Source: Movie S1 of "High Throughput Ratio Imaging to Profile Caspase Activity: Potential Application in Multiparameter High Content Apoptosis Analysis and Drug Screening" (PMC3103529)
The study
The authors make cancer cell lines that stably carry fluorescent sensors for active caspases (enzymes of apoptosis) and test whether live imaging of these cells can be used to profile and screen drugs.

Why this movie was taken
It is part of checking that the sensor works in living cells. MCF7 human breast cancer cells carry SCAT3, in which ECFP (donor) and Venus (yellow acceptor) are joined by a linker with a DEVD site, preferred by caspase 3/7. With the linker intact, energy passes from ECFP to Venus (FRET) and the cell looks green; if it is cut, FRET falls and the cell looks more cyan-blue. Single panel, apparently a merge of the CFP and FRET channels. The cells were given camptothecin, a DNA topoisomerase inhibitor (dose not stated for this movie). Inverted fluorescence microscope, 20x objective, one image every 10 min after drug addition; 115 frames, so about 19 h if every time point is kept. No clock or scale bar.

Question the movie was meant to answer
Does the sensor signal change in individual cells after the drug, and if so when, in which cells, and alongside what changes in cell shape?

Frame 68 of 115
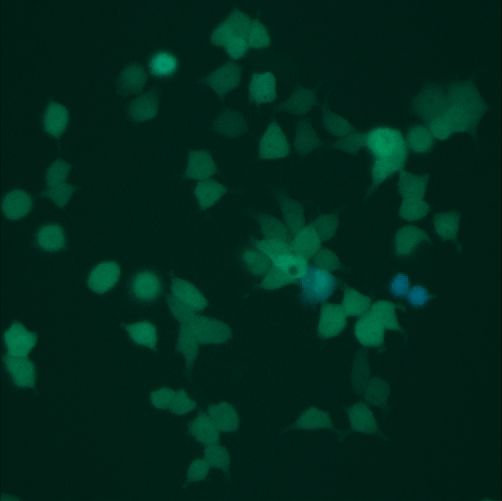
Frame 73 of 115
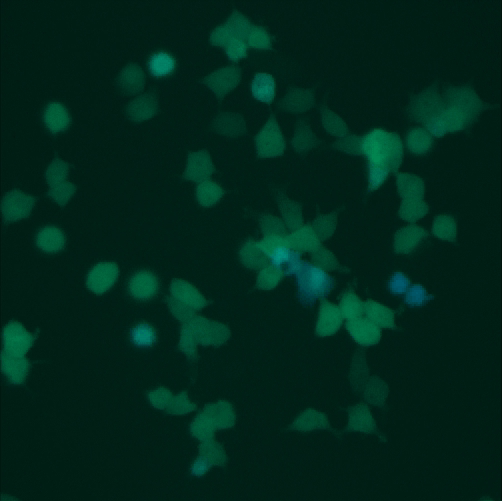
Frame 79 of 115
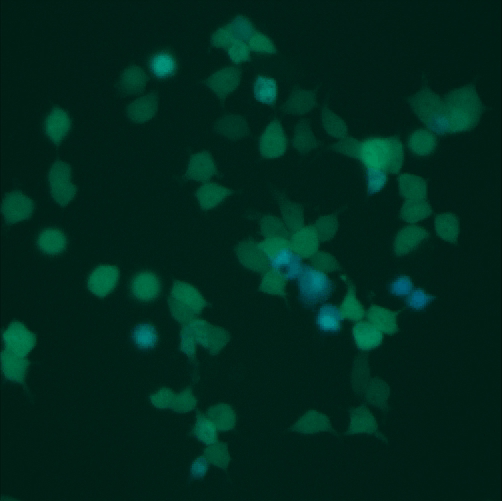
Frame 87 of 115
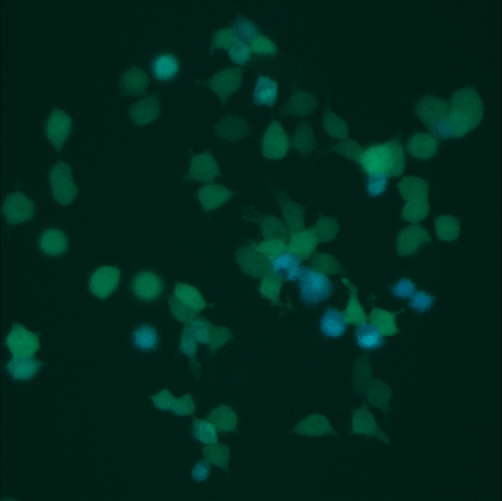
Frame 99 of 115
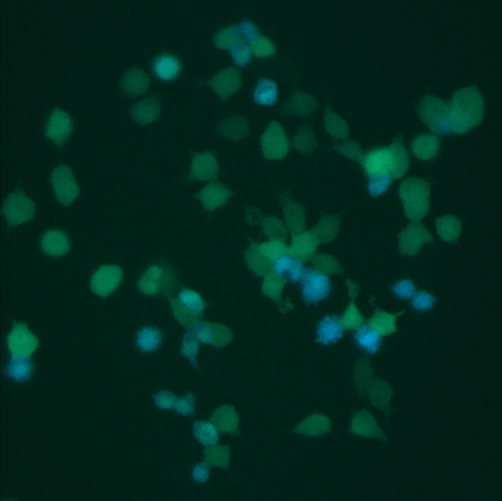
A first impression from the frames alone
Sensor cleavage starts like a death response, then stalls at an intermediate level. Seen: this cell leaves the high-FRET state at about frames 65-68, at a pace like the blocky cell near it. It then stays smooth, round and intermediate to the end, while the blocky cell and others become strongly donor-like. Notes made during the movie put its plateau at roughly 40% of the full shift, with shrinkage at onset and later size recovery. Established: executioner caspase activation is usually all-or-none once mitochondria permeabilize, although XIAP restraint or partial permeabilization can give sublethal activity. Inference: caspase-7 may have been switched on and then restrained, so this cell could be a survivor of caspase activation. Its high expression, giving more substrate to cut, or clipping of the merged channels could also produce a plateau.

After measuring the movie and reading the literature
One dying cell stops cutting its sensor midway
In one drug-treated breast cancer cell the death-enzyme sensor began to be cut like its neighbours' but levelled off with roughly half of it cut and stayed there for about three to four hours, while the cell stayed shrunken and round after brief blebbing, so it looks more like a cell that died with the cutting unfinished than like a survivor.

The needed tests of fate (viability, drug washout, a mitochondrial reporter, raw channels) cannot be run on this movie, so only the time course is established, and only in one cell.

After camptothecin, MCF7 cells convert one by one from green, intact sensor to cyan-blue, cut sensor. The brightest cell of the upper trio starts like its neighbours: its blue/green ratio leaves baseline near frame 68, two frames before the blocky cell and with similar steepness. It then slows and, over frames 95-114, rises only 0.006+-0.004 per 10 frames, at 39% of the full ratio shift. With both channels measured in a wide aperture this is roughly half of the sensor cut. Among 15 responder traces it was the only one flat midway. Adding 11 more, mostly in clusters, gave one further flat trace at about 80% of the shift, in a pile of cells where a green neighbour may contaminate the signal, and one invalid trace.

The display does not explain the target's plateau: uncut cells keep a steady ratio, no 8-bit ceiling is reached, the core has a uniform ratio, and Fig S1 shows the cell bright in both single channels. Clipping in the camera data remains possible. High expression alone is weak: cells about 20% dimmer reach 94-95%.

One measurement cuts against a final stop. The blocky neighbour also slowed, near the same ratio, over frames 74-86, then resumed. The target did not resume in about four hours, but a longer pause is possible.

The survivor reading is weaker. The cell loses about a quarter of its area at onset and regains little; the later apparent enlargement goes with blurrier edges. It shows small bumps until about frame 86, then goes still and smooth as the ratio levels off. It does not re-spread and keeps its fluorescence. The best reading is an apoptotic cell whose DEVD-cutting activity ran down before the sensor was used up; the cause is untested.

Movie S2, with another drug, gave no clean isolated plateau; flat traces there lie in clusters or haze, and most intermediate cells are late and still rising. The paper arrows this same cell in Fig S1 as FRET loss without comment on its incomplete change; Fig S3 shows only endpoint fields with another drug; the text scores rounded cells as dead. Premature or limited caspase activity is already described, most nearly in models of apoptosome shut-off with XIAP, and in reporter kinetics, minority permeabilization and direct caspase activation. This is one example of a known kind.

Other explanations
Overlapping possibilities, not summing to one. 
1) Long pause that would have resumed after frame 114: for, the blocky neighbour slowed near the same ratio and resumed; against, no resumption in about 4 h. About 0.15. 
2) Survivor of restrained caspase-7: for, partial cut, no rupture, stall; against, lasting shrinkage, blebs, no re-spreading, no real size recovery. About 0.12. 
3) High expression alone: brightest responder (G+B 144 versus 115-123 for C2, C3, edge cell), but C2 and C3 reach 94-95% and the edge cell 76% while rising. More substrate slows cutting but should not stop it (inference). About 0.07. 
4) Optical mixing: rounded, out-of-focus cell, stacked cell or uncut compartment; core ratio uniform and cell isolated. About 0.08. 
5) Clipping before export: no 8-bit ceiling and smooth profile, raw data unseen. About 0.05. 
6) pH or other change in Venus: no acceptor-only channel. About 0.05.

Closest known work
Nearest: PMC7493894 (opened by passages): apoptosome timer plus XIAP shutting down apoptosis with limited caspase-3 substrate cleavage, models trained on HeLa FRET data; same idea of early shut-off, but modelled and caspase-3. 
PMC4461398 (opened by passages): FRET reporter cleavage rate falls back in surviving cells without exhaustion of reporter; similar kinetics, but caspase-8 before MOMP, TRAIL. 
PMC4352766 (opened by passages): minority MOMP, limited caspase activity and substrate cleavage with survival in HeLa/U2OS; here the cell shrinks and blebs. 
PMC9942801 (opened by passages): HeLa cells can survive direct caspase-3 activation; other system, turn-on reporter. 
Rehm 2006 and Albeck 2008a, cited in PMC4461398, were not read. Left as new: only one MCF7 single-cell trace of a partial stop after camptothecin.

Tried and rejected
First tracking used wrong seeds and was discarded. Not supported: 8-bit clipping, global ratio drift, core/edge mixing, substrate load alone, size recovery (mostly defocus). My earlier '1 of 15' was widened to 26 traces: one invalid flat trace (topleft), one flat trace at about 80% in a pile (ctrUp). My earlier 'less than half cut' was changed to about half after the wide-aperture measurement. Movie S2 automatic search: no clean isolated plateau. Lower trio cell responds from about frame 101 and is still rising.

